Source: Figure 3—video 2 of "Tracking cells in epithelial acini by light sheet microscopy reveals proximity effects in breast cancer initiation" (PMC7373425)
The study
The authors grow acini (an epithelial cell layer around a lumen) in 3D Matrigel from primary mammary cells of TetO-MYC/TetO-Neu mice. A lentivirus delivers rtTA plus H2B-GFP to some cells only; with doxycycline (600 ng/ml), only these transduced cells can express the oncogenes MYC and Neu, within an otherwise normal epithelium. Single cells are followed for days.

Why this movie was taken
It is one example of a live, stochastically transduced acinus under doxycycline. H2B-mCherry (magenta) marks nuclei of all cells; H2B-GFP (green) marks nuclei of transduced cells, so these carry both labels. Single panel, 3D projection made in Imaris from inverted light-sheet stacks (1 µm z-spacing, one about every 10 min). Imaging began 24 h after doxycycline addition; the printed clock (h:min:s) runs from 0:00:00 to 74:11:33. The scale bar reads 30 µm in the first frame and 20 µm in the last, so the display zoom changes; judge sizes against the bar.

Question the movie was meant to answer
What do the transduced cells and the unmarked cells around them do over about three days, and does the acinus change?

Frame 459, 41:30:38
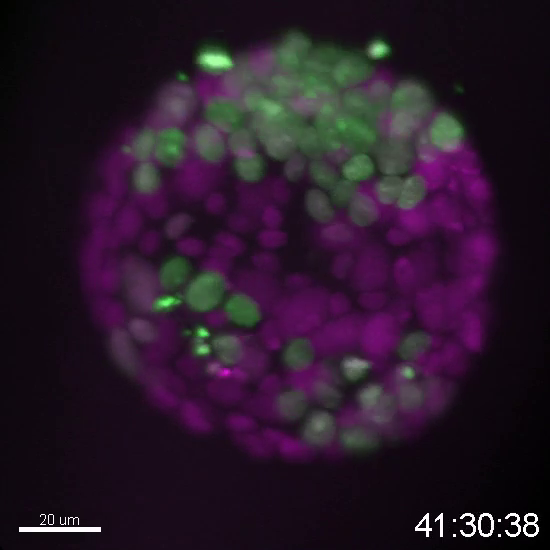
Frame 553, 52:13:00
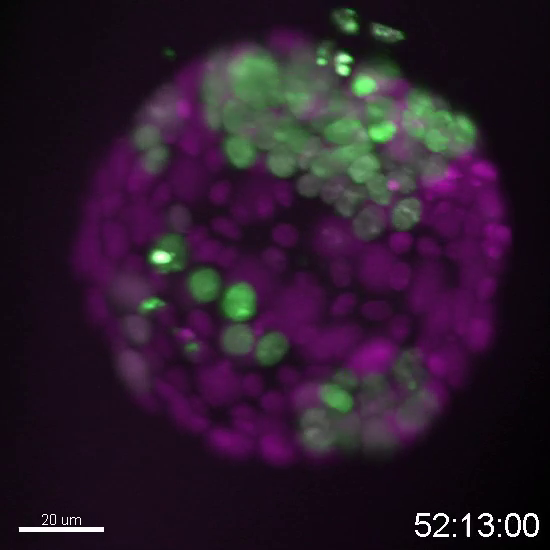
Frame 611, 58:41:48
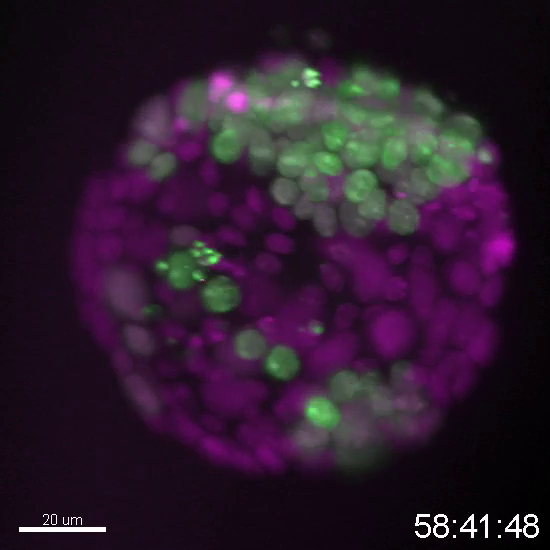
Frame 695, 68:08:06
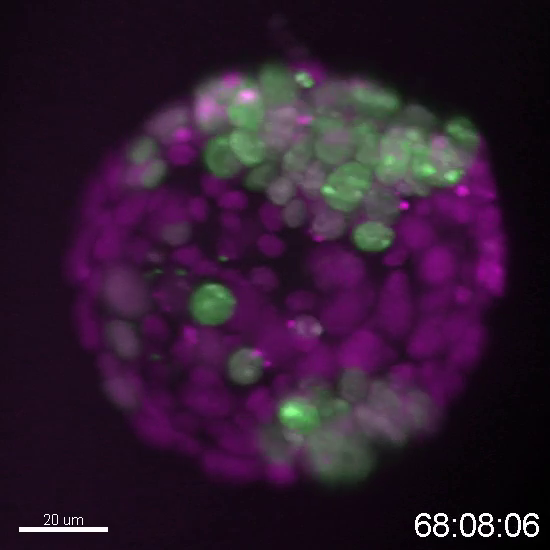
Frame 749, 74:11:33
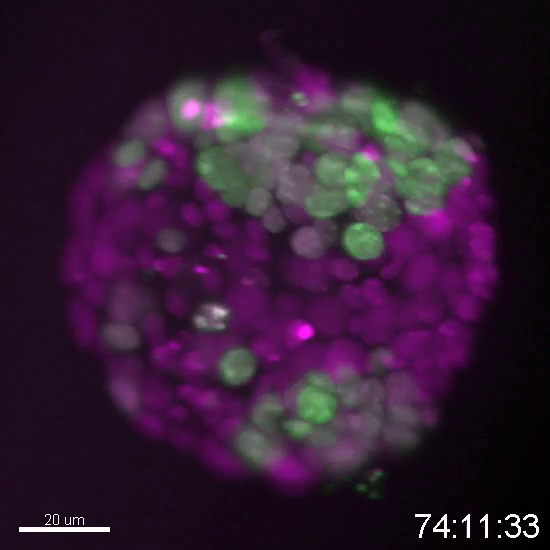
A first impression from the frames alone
A relative of 8-hour cyclers stays undivided for roughly 27 hours while its nucleus enlarges, then dies. Frames: this nucleus can be followed at about 2 h spacing in the sheets from the 45:10 division. It is about 7 µm across near 52 h and about 10 by 12 µm at 71:47, stays smooth, and fragments by 72:13 with no visible mitosis in between. Earlier cycles in the same lineage took about 11 h and then 7.5 to 9 h. Its GFP does not fade as a swelling nucleus with fixed content should, so total H2B probably rises. Established: prolonged G2 arrest or DNA re-replication enlarges nuclei, and oncogene-driven replication stress can trigger either. Inference: fast early cycles may have led to checkpoint arrest or polyploidy before death.

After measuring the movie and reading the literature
Slow-growing clone cell dies without dividing
One oncogene-bearing cell went 27 hours without dividing while its nucleus slowly grew and then broke up, but it only reached the size its relatives have just before an ordinary division, and none of its five tracked neighbours in the clone divided in that time either.

The observation stands; its interpretation mostly does not. DNA content, cycle phase and damage are not measurable in this projection, so any cause is untested.

The nucleus is the lower daughter of a mitosis at about 45 h. It can be followed at 13.5 min spacing as one nucleus until it breaks up near 72 h, with no division seen. The risky moment is near 57.7 h, when neighbour C breaks up and debris lies over it. Position, area and GFP before and after match this cell and not C.

It enlarges from about 43 to 80 µm² after scale-bar correction, mostly after 59 h. That is not abnormal: its mother measured 82 µm² just before dividing, another member 88 µm², and four nuclei near mitosis at about 18-19 h measured 69-100 µm². The cell went from newborn to ordinary pre-division size, slowly. Polyploidy is not needed, though not excluded: its GFP proxy ended 25% above its mother's. The unfading GFP is no evidence either. The reporter is made under a PGK promoter, and two undivided neighbours about double the same proxy while growing little.

The long delay is not special. Of six nuclei in the row at 45 h, none divided afterwards and five died by 72 h. Before that, intervals in the clone had lengthened from about 8 h to at least 15 h, the later tracks being probable because of crowding.

Nor does enlargement explain death. B (80 µm²) and C (70) died large, but A, L and E died at 42-49 µm², and A, B's own sister, only about 4.5 h after birth. This removes a claim in my first draft that the clone dies at or before division. C's coarse strands one frame before debris hint at trouble on mitotic entry in that one cell. Some of B's later growth may be spreading into space C left.

In video 3 one transduced nucleus stayed undivided for about 69 h and enlarged somewhat, with saturated signal, but did not die. Enlargement then death was not repeated in another movie.

The source paper plots lineage trees with long unbranched lines and early endings, and in one unnamed acinus a transduced-cell count that goes 17, 61, 82, 76. I found no nuclear growth measurement. Published work links Myc to weakened G2/M control, apoptosis and endoreduplication in other settings. What is left as new is the size track of one cell, with C as a partial second: a minor case of a known kind.

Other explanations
1. Checkpoint (G2) arrest from oncogene-driven replication stress, then death: fits pre-mitotic size; against, growth goes on to the end and most row members died small. No marker. About 15%.
2. Re-replication or polyploidy: predicts size or H2B beyond a pre-mitotic cell. Area is not larger (79.8 against 81.6 and up to 100). GFP proxy is 25% above the mother's, which is against me but within the gain seen in neighbours that hardly grow. The proxy's own conservation test is poor: two newborns sum to 411-516 at 493-497 against 639 in the mother. About 7%.
3. Swap or hidden division at 601-607: contradicted by position, area and GFP. About 3%.
4. Mainly flattening or swelling after C's death freed space at 57.7 h: growth rate triples then; GFP mean does not fall, but GFP is being made. About 5% as the sole cause; may contribute to the best reading.
5. Zoom: bar changes about 8%, corrected; D by the same measure goes only from about 43 to 48. Excluded as main cause.
6. Phototoxicity or culture ageing as the cause of delay and death: not excluded by one movie; authors argue against it from fixed cultures. This is about cause, so it is not exclusive of the best reading.

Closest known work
PMC7373425 (source, opened): nearest. Lineage trees already plot undivided and terminated branches in the same system. Left over: nuclear size of such a cell along its track.
PMC2394331 (opened by keyword): c-Myc in human mammary epithelial cells weakens the radiation-induced G2/M arrest and sensitises to apoptosis; same oncogene and tissue, but needs radiation, and points to less G2 arrest.
PMC2673584 (opened by keyword): Myc increases paclitaxel-induced endoreduplication in melanoma cells; its introduction cites Myc-stimulated normal fibroblasts arresting in G2 and becoming aneuploid, probably by endoreduplication. Nearest precedent for the reader's mechanism; other cells and a drug.
PMC2440349 (abstract opening only): Pim-1 makes prostate and mammary epithelial cells polyploid.
PMC3899331 (abstract opening only): live imaging of Vpr-induced G2 arrest and apoptosis.

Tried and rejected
Went against my first draft: I had described the clone as dying before or on entering division. Measuring all six row members showed 3 of 5 deaths at 42-49 µm², so that claim is withdrawn. I had also used daughters' GFP proxy at 46-48 h (720-750) as a conservation control; A was then merged with L by the watershed (65 µm² at 501, against 42-46 when separated at 513-523), so that control is withdrawn.
Other watershed failures, not relied on: P at 391, one daughter at 273, B at 601-607, E at 681.
Rejected: swap with C; zoom; repeated or spliced frames (eight near-duplicate pairs, no large jumps); GFP rise as evidence of DNA gain. Mean red in B rises from about 61 to 75 but overlaps unmarked nuclei, and D rises too (71 to 89), so unused.

